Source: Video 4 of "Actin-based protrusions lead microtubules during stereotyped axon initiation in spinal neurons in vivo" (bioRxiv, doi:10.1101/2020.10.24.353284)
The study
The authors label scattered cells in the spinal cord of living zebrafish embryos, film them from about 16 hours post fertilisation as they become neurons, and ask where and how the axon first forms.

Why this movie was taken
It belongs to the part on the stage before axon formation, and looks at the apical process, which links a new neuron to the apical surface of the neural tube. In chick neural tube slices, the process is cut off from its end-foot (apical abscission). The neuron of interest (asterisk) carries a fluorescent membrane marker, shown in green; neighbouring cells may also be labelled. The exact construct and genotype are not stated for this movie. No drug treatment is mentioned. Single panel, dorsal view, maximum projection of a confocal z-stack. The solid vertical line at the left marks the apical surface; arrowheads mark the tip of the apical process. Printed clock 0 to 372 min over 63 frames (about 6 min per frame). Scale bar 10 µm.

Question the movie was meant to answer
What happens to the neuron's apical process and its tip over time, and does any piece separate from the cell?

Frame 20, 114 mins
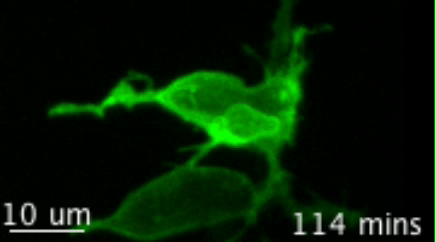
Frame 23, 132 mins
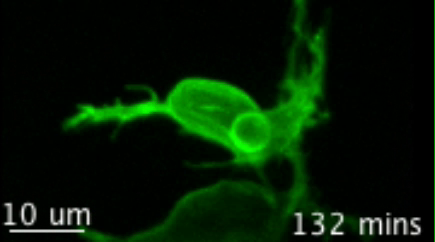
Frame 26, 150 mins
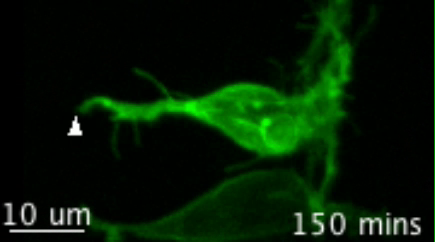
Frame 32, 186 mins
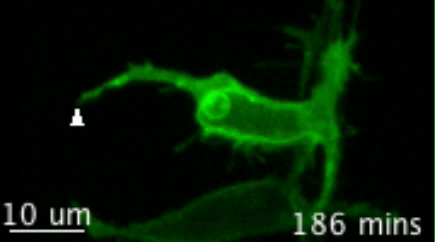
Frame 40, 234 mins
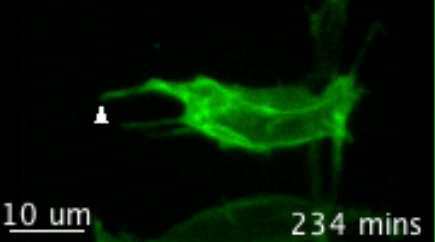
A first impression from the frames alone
A membrane-rimmed sphere forms, appears to enter the soma and breaks down within about 2 h, possibly an engulfed dying fragment or sister. Seen: an irregular rounded outline beside the soma at 114 min becomes a smooth sphere about 5 µm wide by 126-132 min. It lies within the soma outline by 150-156 min. Smaller rims are at the apical end of the soma at 168-186 min. By 198-210 min the rim concentrates into one bright patch, and by 228-234 min only small bright bodies remain. Known: typical blebs last minutes, whereas phagosomes and macropinosomes can shrink and fragment over tens of minutes. Inference: the order outside/edge, inside, shrinkage, puncta resembles uptake and digestion. A newborn neuron engulfing a neighbour's or sister's fragment just before apical withdrawal would be unexpected. A self-made giant vacuole that stores or recycles membrane is an equally open alternative. Continuity across 162-168 min is not proven.

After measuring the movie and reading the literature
Young neuron carries a large membrane-walled sphere
In one newborn zebrafish spinal neuron, a membrane-walled sphere about 5 µm wide appears at the cell's side, a smaller one of about 3 µm is later seen at the opposite end of the cell body and then breaks up; whether it is one bubble, and whether it holds swallowed debris or only fluid, cannot be told from this movie.

First, what cannot be tested here: whether the sphere lies inside the neuron, whether one body is seen throughout, and what it contains. There are no z-slices, no second colour and no marker, and frames are 6 min apart. The evidence is one sequence in one neuron.

What is seen is real. Nothing like the sphere is present up to 108 min. At 114 min an irregular outline with a strongly bright crescent lies on the flank facing the labelled neighbour; by 126-138 min it is a smooth closed ring 4.9 µm across. A search for complete rings scored 0.95-1.00 in those three frames and 0.93-0.97 at 174, 180 and 192 min, against at most 0.73 in 39 other frames; 11 of 17 sphere frames beat that maximum and 6 do not. The later ring, about 3 µm, sits at the apical end of the soma. It gathers into a bright patch at about 198-216 min and small bright bodies remain by 222-234 min.

Two parts of the first account are weaker. 'Outside, then inside' is not shown: the body is within the projected silhouette throughout. And gradual shrinkage is not shown: the size is flat before 144 min and flat after 174 min, with the drop in 150-168 min, where fits are poor, the position jumps by about 4.5 and 7 µm, and two rims may be present. Intermediate sizes (3.8, 3.2, 3.5 µm) favour one body without proving it.

The best reading is a large endocytic vacuole that resolves (about 60%). Macropinosomes in immune cells shrink and break into tubules. A phagosome would look the same with a membrane label. A puncta-filled body in or over the neighbour at 0-42 min hints at debris nearby but cannot be linked to the sphere; a sister fragment has no support. Two bodies, a bleb or pushed-in protrusion, and an overlying body remain open.

It did not repeat: 0 of 5 movies opened, of which only Video 01 is a fair comparison (others).

The paper does not report it. Figure 2B seems to show this cell from the time the ring has collapsed, and the passages and legends read do not mention it. Uptake of dead cells by zebrafish embryonic epithelia is the nearest opened precedent; microglia do it in the older spinal cord. What is left as new is a phagosome-sized sphere in a newborn spinal neuron, of unknown content. The original z-stack would settle enclosure.

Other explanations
Estimates below overlap in part.
1) Phagosome with a dying neighbour's fragment, about 25% (part of the 60%). For: size suits an apoptotic body; cup-like crescent; puncta-filled rounded body in or over the neighbour at 0-42 min. Against: no fragment is seen approaching; that body is cut by the frame edge and not traced. Nothing supports a sister origin.
2) Two or more unrelated bodies, about 20%. For: two flat size plateaus (4.9-4.6 and 3.0-3.2 µm), jumps of 4.5 and 7 µm, two rims at 168 min. Against: intermediate sizes of 3.8, 3.2, 3.5 µm at 156-168 min and no frame clearly without a sphere.
3) Bleb, rounded lobe, or a neighbour's protrusion pushed into the cell, about 15%. For: starts at the edge; the cell rings an unlabelled space at 318-324 min. Against: long duration, closed rim, later apical position.
4) Separate cell or debris above or below the neuron, about 10-15%. For: projection only. Against: stays within the silhouette in every frame.
5) Nucleus or division, unlikely: a larger dark nuclear area is seen separately and no daughter forms.
6) Imaging artefact, below 3%.
A stress response to mRNA labelling could drive any of 1-3 and is not excluded.

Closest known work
Nearest opened: PMC13522565 (passages). Same: non-professional cells of a live zebrafish embryo take up apoptotic cells into phagosomes; it cites Hoijman et al. 2021 (not opened). Differs: surface epithelium at blastula-gastrula, cargo demonstrated. Left as new: a phagosome-sized sphere in one differentiating spinal neuron, cargo unknown.
PMC4553390 (opened, passages): microglia engulf ablated zebrafish spinal neurons with phagosome-like structures (10 µm), from 48 hpf. Same tissue; other phagocyte, later stage.
PMC9630563 (opened, passages): macropinosomes shrink and break into tubules and vesicles. Similar end stage; immune cells.
PMC11815287 (not opened; opening): brain neurons internalise micron-sized capsules; artificial cargo.
PMC3485219 (not opened; opening): phagosome maturation in a non-professional line.
Recalled only, not returned by searches: engulfment by doublecortin-positive neuronal progenitors and by zebrafish neural crest.

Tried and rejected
Rim-minus-inside score: rejected, because filopodial loops in frames 8-11 scored as high as the sphere (up to 65) and diameters were biased low. Median-profile fit: unstable in frames 20, 25, 26, 35. Replaced by the unseeded two-sided score, which still fails to beat its null in 6 of 17 sphere frames.
Interior brightness as a cargo test: rejected, the projection adds membrane above and below. Silhouette depth as an enclosure test: rejected, it is the same in all frames.
Ringed space at 318-324 min as a second uptake event: rejected, at the edge, one or two frames, nothing internalised. Neighbour's puncta-filled body as the source: not traceable, cut by the frame edge.
The title claim of steady shrinkage was dropped: two flat size plateaus joined across a poorly fitted gap.

